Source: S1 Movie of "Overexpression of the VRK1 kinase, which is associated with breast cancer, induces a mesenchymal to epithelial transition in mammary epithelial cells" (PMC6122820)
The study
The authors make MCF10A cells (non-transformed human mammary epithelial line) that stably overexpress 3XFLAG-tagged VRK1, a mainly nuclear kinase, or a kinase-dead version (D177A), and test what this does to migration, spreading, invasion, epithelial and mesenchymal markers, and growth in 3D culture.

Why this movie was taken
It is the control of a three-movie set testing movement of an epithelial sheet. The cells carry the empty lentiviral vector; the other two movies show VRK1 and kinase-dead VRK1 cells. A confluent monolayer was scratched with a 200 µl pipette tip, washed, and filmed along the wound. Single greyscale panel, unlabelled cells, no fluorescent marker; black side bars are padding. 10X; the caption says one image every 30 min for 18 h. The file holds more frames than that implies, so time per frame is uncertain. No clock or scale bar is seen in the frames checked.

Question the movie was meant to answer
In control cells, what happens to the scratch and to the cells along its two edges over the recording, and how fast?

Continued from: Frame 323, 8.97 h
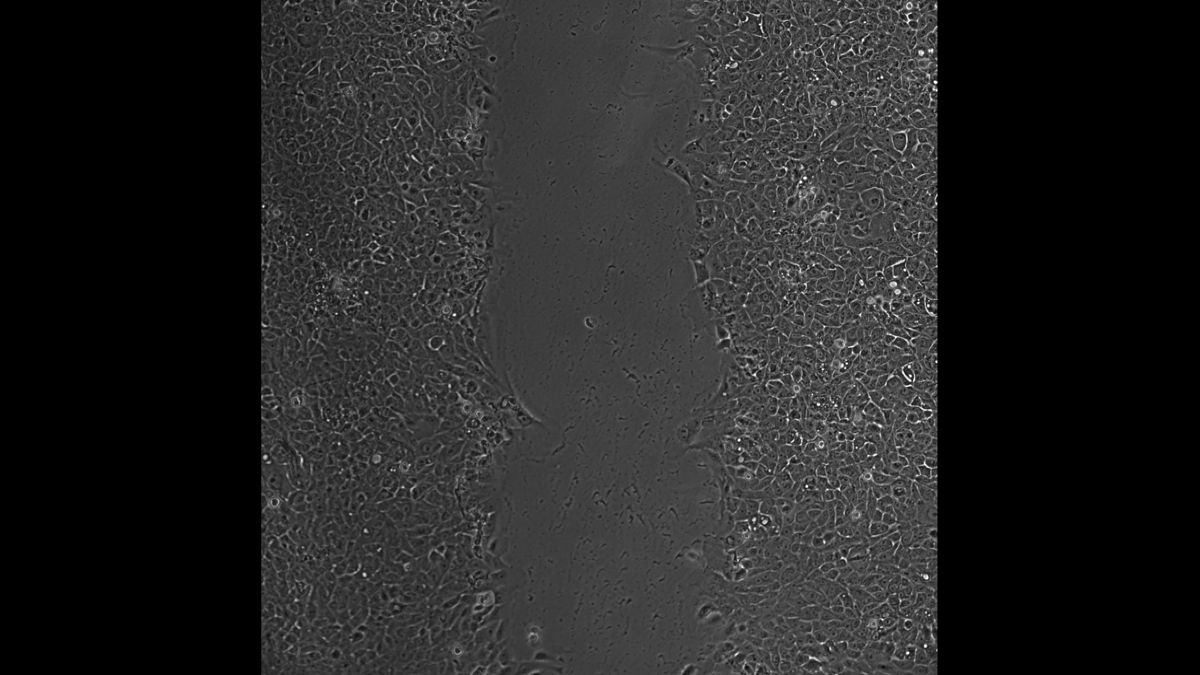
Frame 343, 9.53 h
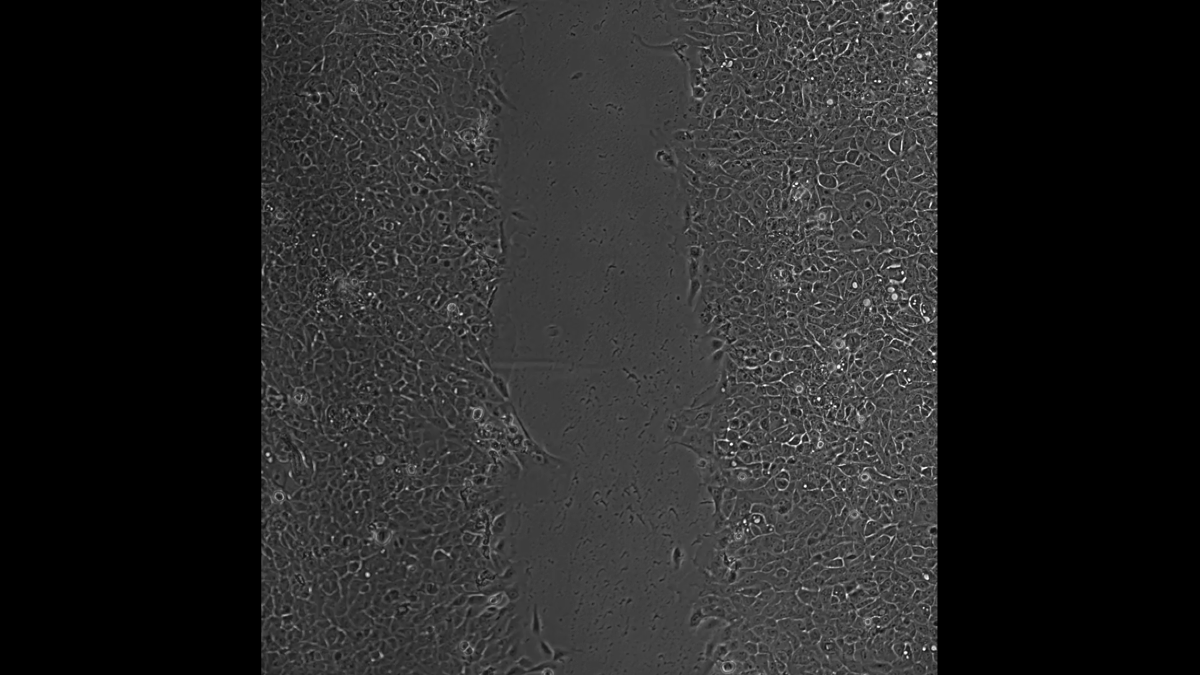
The left finger is lengthening down the wound rather than straight across it. Its tip has moved ahead, and more stretched bodies line the taut arc above, as followers coupled by junctions to a leader would. The right-edge fan opposite has also gained a little, so the gap closes fastest here. Overall it loses perhaps 10% over two updates while floor fragments hold still; roughly 40% of the original width is now covered.

Along the middle right margin, a stretched edge cell has moved forward and realigned along the wound, smoothing the edge, possibly under actomyosin tension. Below it, the two lobes of the dividing edge cell have separated into a matched pair that keeps a shared straight border, as daughters would. Farther up, the elongated cell became compact and lost its long process, so its polarity was temporary.

The re-adhered cell ahead of the lower right front becomes a spindle, then a shorter body farther into the gap, supporting crawling. Low on the left, the close pair has become two spindles end to end. The loose round cell has therefore most likely divided, and its daughters have spread on the wound floor.

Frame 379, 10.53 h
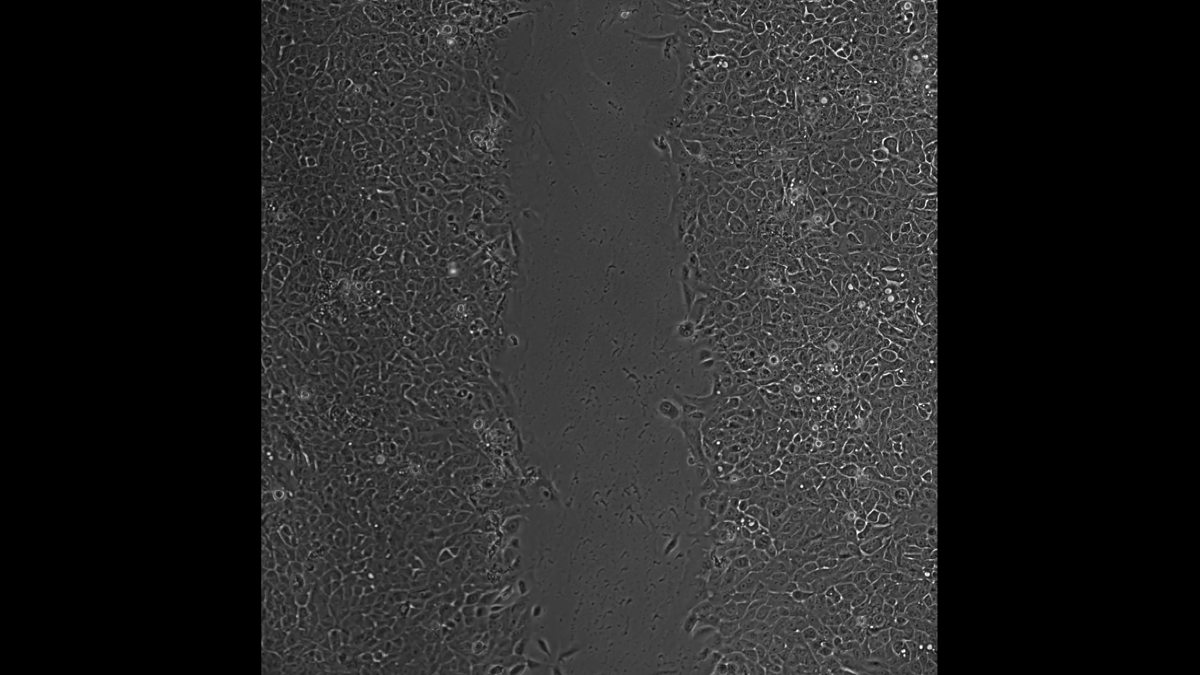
Both fronts are still advancing as joined sheets, and the lagging edge is catching up with the local leads. The gap loses roughly another 15% while floor fragments hold still, so about half its original width is covered. On the left, cells fill the concave arc above the finger, blunting it, while its tip creeps farther down the wound. Followers are probably adding their own traction, so the taut edge gives way to a broader front.

On the right, the fan narrows: by the first update its lower protrusion has withdrawn and its leading cell body has moved out. That cell then becomes oval, loses its long process, and stays tethered by a stretched neighbour, suggesting tension across their junction. It could be retracting or rounding for mitosis. Above it, the matched daughter pair stays together at the edge. Higher still, a close bright pair appears and vanishes within one update, possibly another division; a neighbouring rounded cell remains.

The isolated cell ahead of the lower right front rounds, then becomes a spindle again with little net travel, so it is attached but poorly directed. A small round cell newly lies just beyond the left margin, perhaps loosened from it.

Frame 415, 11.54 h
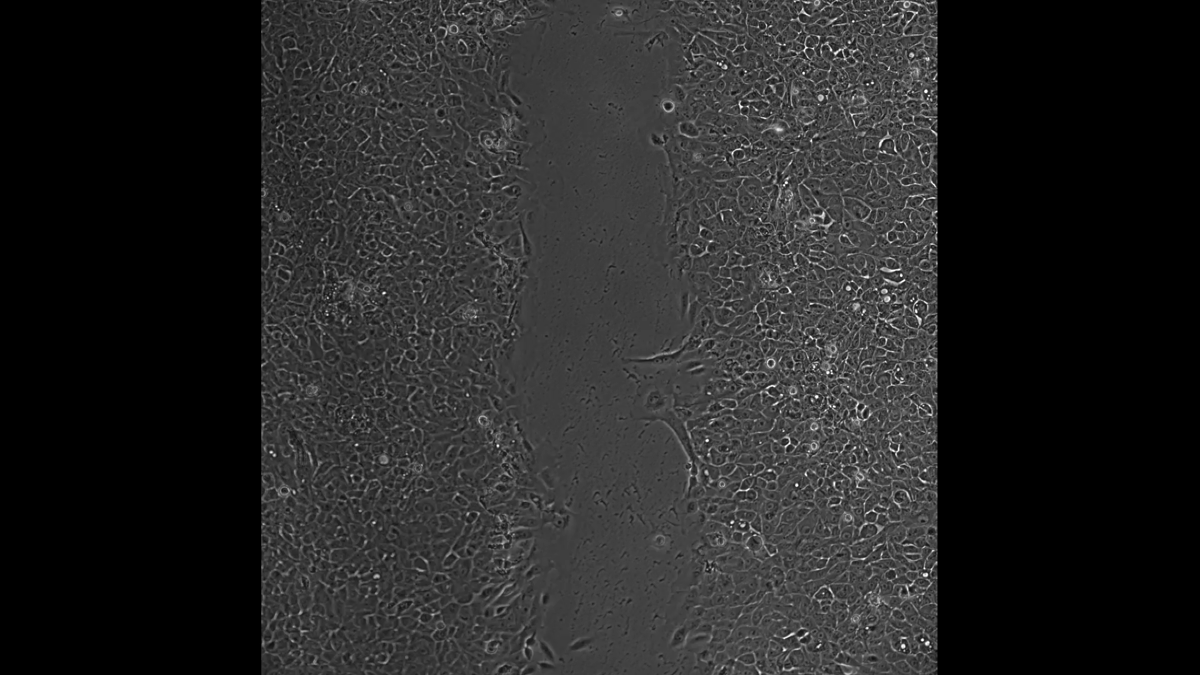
The right front has recovered its local lead. By the first update, the oval tethered cell halfway down had flattened, and it is now broad and low with processes, while its stretched follower lines a taut concave edge behind it. Its rounding was therefore probably temporary retraction rather than mitosis, as no daughters appeared. Just above, an elongated cell replaces the rounded one at the margin, probably the same cell re-spreading; by the second update it reaches much farther into the gap as a long spindle still joined to the sheet.

The left sheet meanwhile advances along most of its length, and the finger shortens its thin process and becomes compact, so the front is catching up with it. The gap loses roughly another 10–15%, leaving well over half its original width covered.

The isolated lower-right cell rounds up again, through loosened adhesion or mitosis. A bright round cell newly sits at the upper right margin, mitotic or detaching. Low on the left, a spindle cell lies farther out, consistent with crawling.

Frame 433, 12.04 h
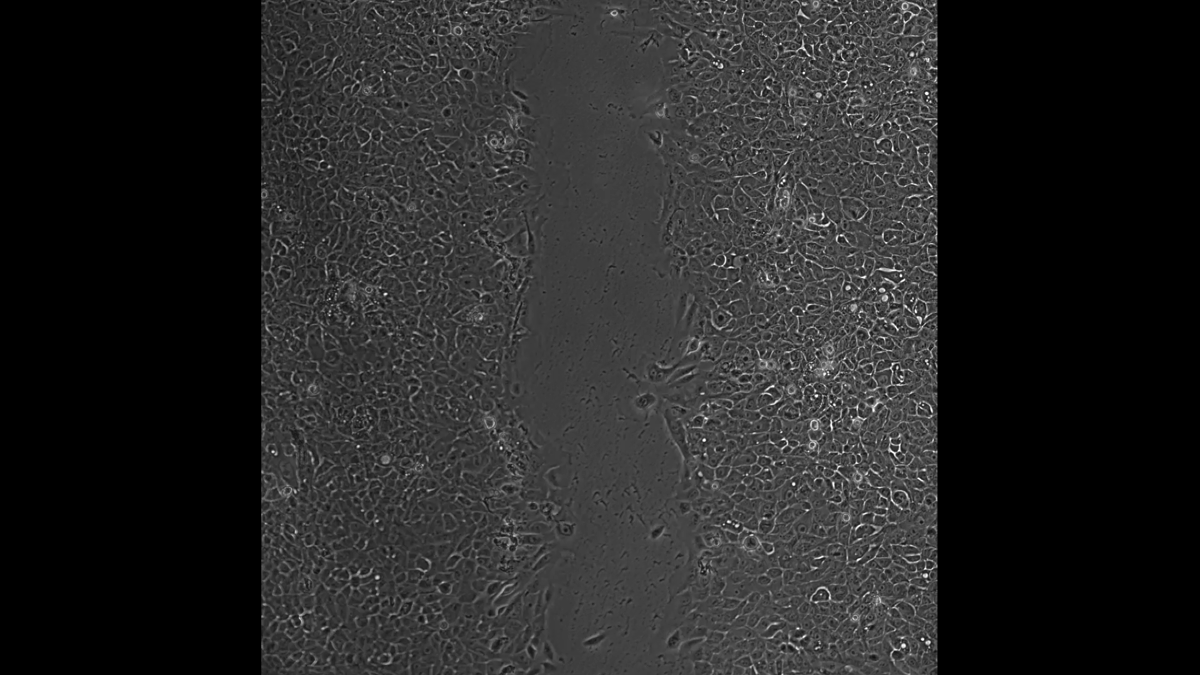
Both sheets keep advancing together, the gap losing roughly another 10% in a single half-hour update as thin borders and dark edge-cell bodies move forward on each side. The lead cells on the right are turning reach into travel. The long spindle's thickened body now lies well out along its former process and the process has shortened, while elongated neighbours line up behind it. Its front adhesions probably held while contractility brought the body forward. The broad cell just below has become compact and dark slightly farther out, its link to the stretched follower less distinct, so tension there may be easing.

The isolated lower-right cell has flattened and put out a short process, making temporary loss of adhesion likelier than mitosis. Low on the left, the spindle has moved farther into the gap, again consistent with crawling. The round cell at the upper right margin is now irregular, either re-spreading or detaching. Behind the right front, a close pair replaces a bright rounded cell at the same place, probably a division, so proliferation may be adding cells to the sheet.

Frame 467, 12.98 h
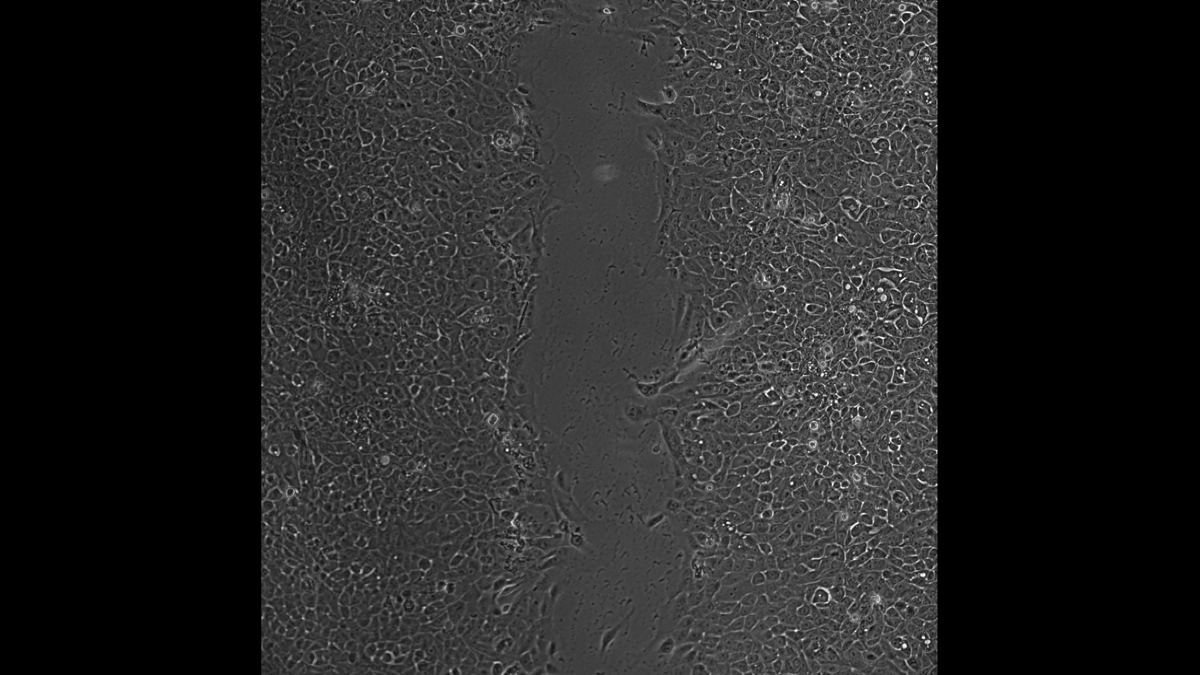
The right front is again turning reach into travel, with its lead cells advancing while still joined to the sheet. The long spindle's body has moved farther out and down the wound, trailing a stretched connection to an elongated follower, so adhesion at its front and junctional pull behind probably act together. The compact cell below has spread flat again slightly farther into the gap, another cycle of contraction and re-spreading. Higher up, an elongated cell reaches into the gap beside a small round one, so the irregular cell there probably re-spread.

On the left, edge cells just above the finger lengthen along the wound behind a low skirt, and the finger tip advances slightly. The whole gap narrows by roughly 10–15% in this one half-hour update, so closure is brisk on both sides.

The low-left spindle has moved farther out and extended a long process, now crawling convincingly. The isolated lower-right cell stays compact, with little net travel. The close pair behind the right front is no longer distinct, consistent with flattening daughters but not proof of division.

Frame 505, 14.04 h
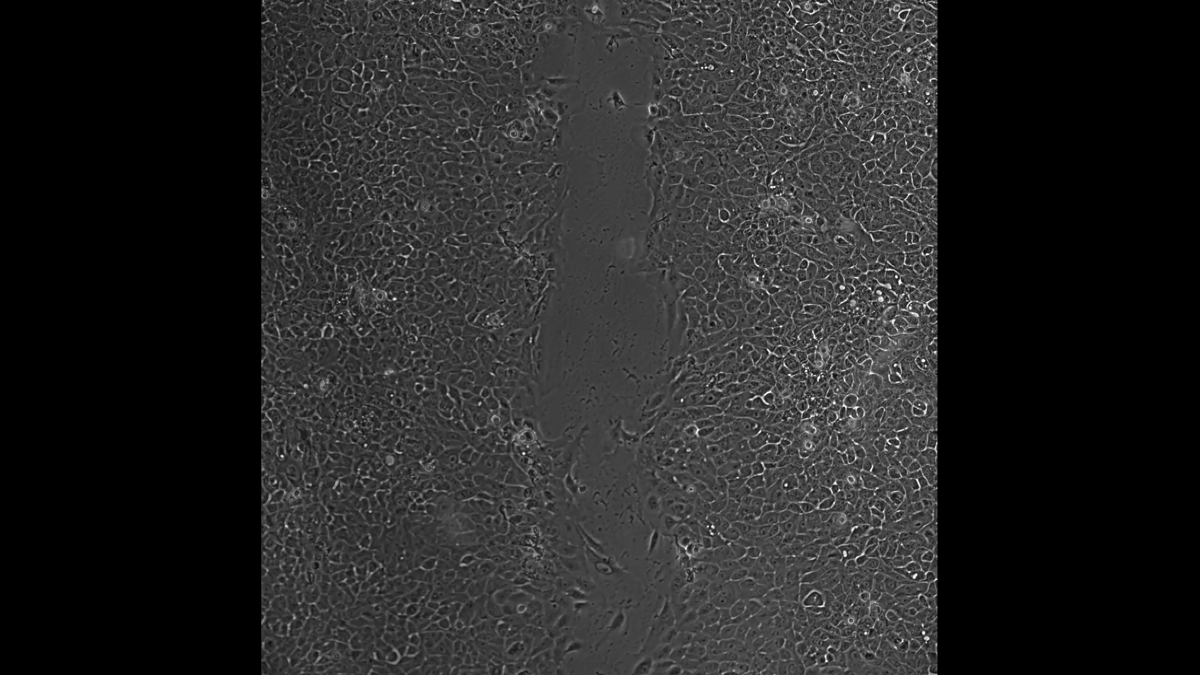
Both sheets keep closing at about the pace they had already reached, and cells far behind the fronts move with them. Over three half-hour updates the gap loses roughly a third of its remaining width, leaving more than three quarters of the original covered. Drift toward the wound is graded on both banks: the deepest rows in view move at about half the pace of those near the edge, while floor fragments stay put. Leader traction passed back through junctions, helped by the followers' own crawling, could explain this.

Midway down, the right lead cell spread with a long process, contracted, then re-extended while still chained to followers. The left finger's process now reaches the border of its low skirt, so first touch may be starting, though contact cannot be resolved. Within the finger, a dark spindle becomes two-lobed, possibly dividing. In the upper right, the elongated cell's body has moved well into the gap, held by at most a thin thread, so cohesion is loosening there. The low-left finger cells stretched into long spindles, and one is now spreading broadly ahead. The right sheet has nearly caught the isolated lower-right cell.

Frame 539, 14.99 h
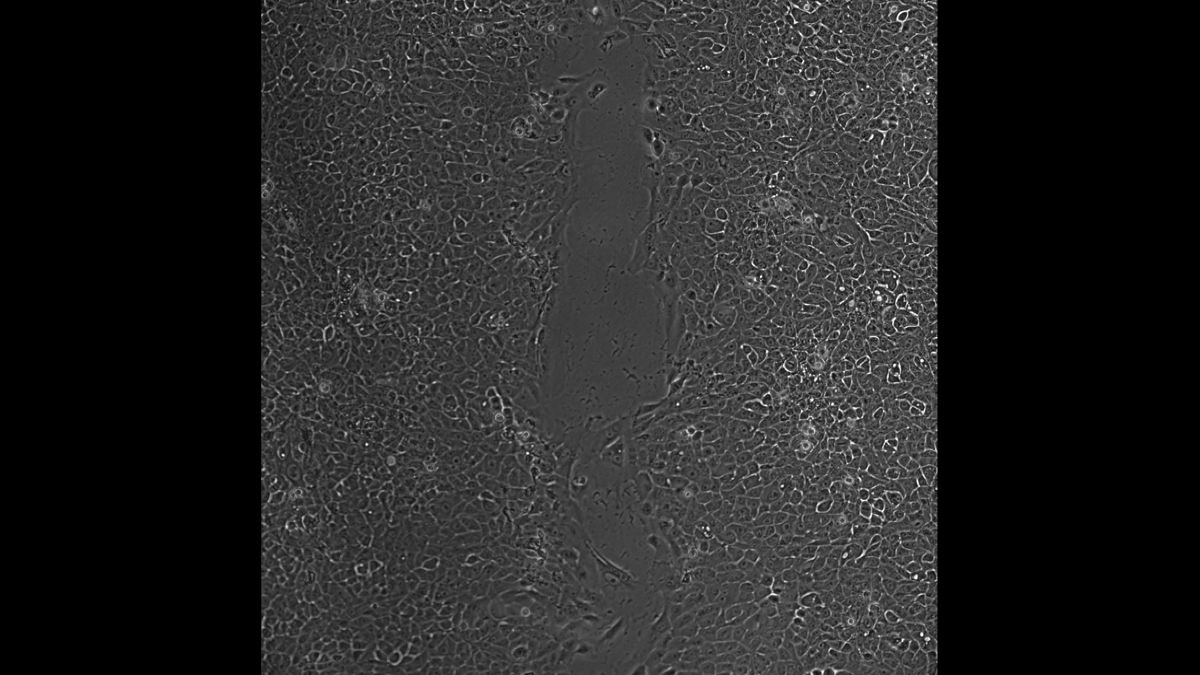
The opposing fronts now appear to be in contact midway down the wound. The space between the left finger and the right lead cell is bridged by low, flat cytoplasm and stretched cells, almost dividing the gap in two. At this magnification, overlap, touching and a mature junction look alike. If contact holds, E-cadherin adhesion would probably form there, damp protrusion locally and let the gap zip shut from the bridge.

Elsewhere closure is uneven. The right front spreads a broad skirt, probably a lamellipodium, above its concave middle stretch, which barely moves. The gap loses about a tenth of what remained in this single half-hour update, a similar or slightly lower pace than before. Low on the left, spindle cells span more of the gap, while the right sheet has reached the isolated cell.

In the upper gap, the cell shed from the right front has crossed further toward the left, now compact and without a visible tether: it has detached. Two dark rounded bodies newly sit together at the right margin, perhaps daughters or retracting cells.

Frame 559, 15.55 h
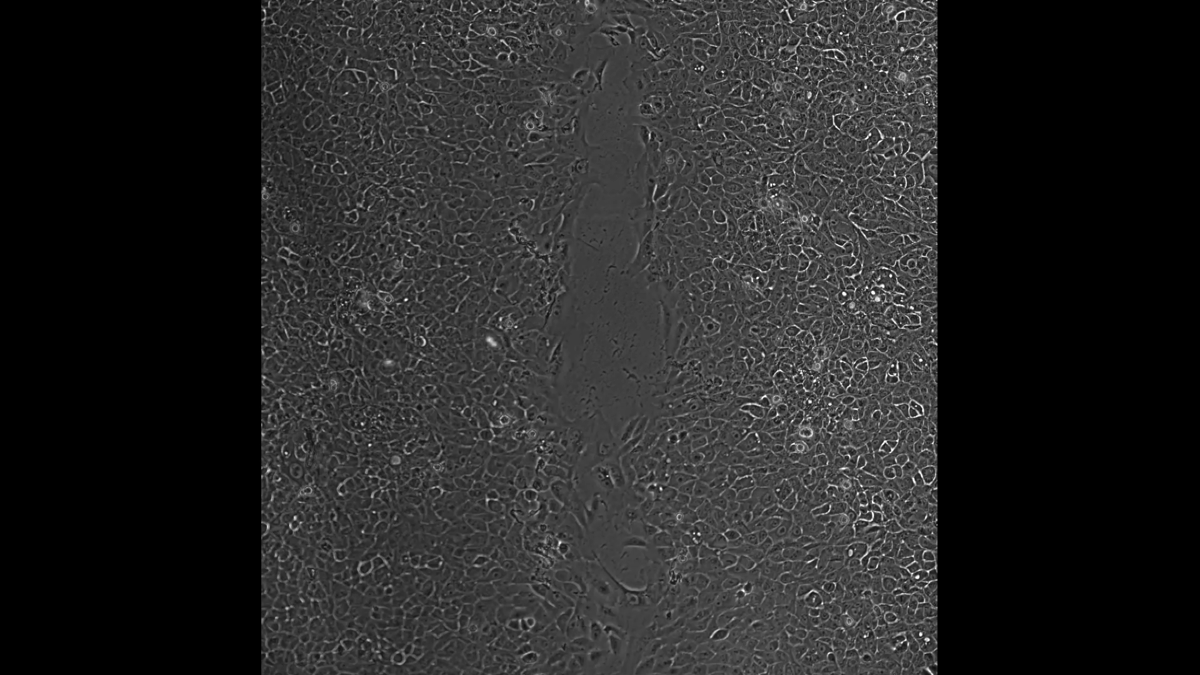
The bridge has held through both half-hour updates and broadened, so the opposing cells have probably adhered rather than merely overlapped, though junctions cannot be resolved. It leaves a lower pocket that is now closing fastest. By the first update, the left spindle cells had stretched across to the right sheet, enclosing the pocket behind a smooth, curved edge. By the second, low spreading cells had filled much of its upper part, leaving only a small rounded hole. The taut rim suggests actomyosin tension, perhaps a purse-string, but crawling clearly contributes most.

The larger gap above closes more slowly. Its broad middle narrows by roughly 10–15%, mainly from the left, while cells increasingly span its upper end.

The detached cell has become a spindle beside a left-edge cell, so it may be joining the opposite sheet. The dark pair on the right margin has lengthened along the edge, favouring re-spreading; division remains unproven.

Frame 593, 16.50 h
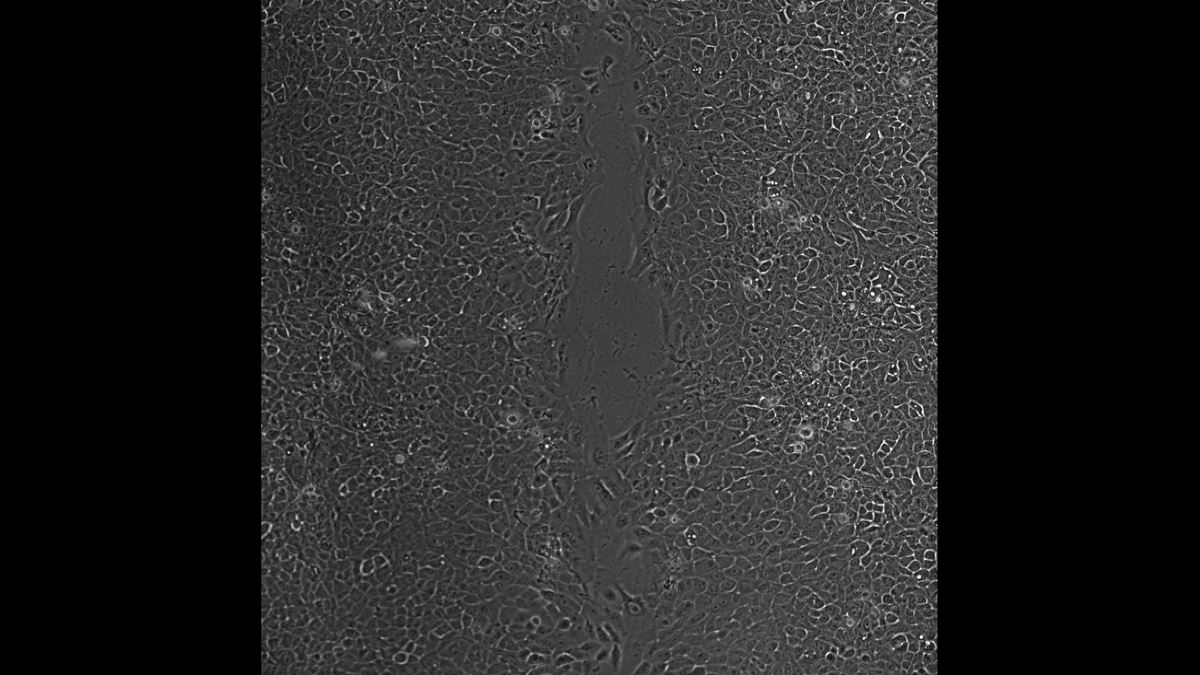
The lower pocket has almost closed within a single half-hour update, leaving the two sheets joined, or nearly so, along the lower third of the wound. The smooth curved rim of the last hole is gone, replaced by low, spread cells, some with visible nuclei, and by one branched cell at the pocket's lower end. This favours crawling and spreading over a sustained actomyosin purse-string. A couple of floor fragments still show unchanged inside the former hole, so a small patch may be bare or only thinly covered, and junctions remain unresolved.

The upper gap is still open and loses roughly 10%. Its lower end tapers as cells extend from the bridge and left front, which now reaches floor fragments that previously lay in the open. A pointed edge cell reaches out from the middle right margin, and spindle cells on the left now slant toward the wound.

The detached cell has shortened but stays near the top of the gap beside left-edge cells, so it has not clearly integrated. Lower down, a different, compact cell still joined to the left front spreads into the gap. Along the right margin, elongated cells have given way to bright-rimmed oval ones, either retracting or dividing.

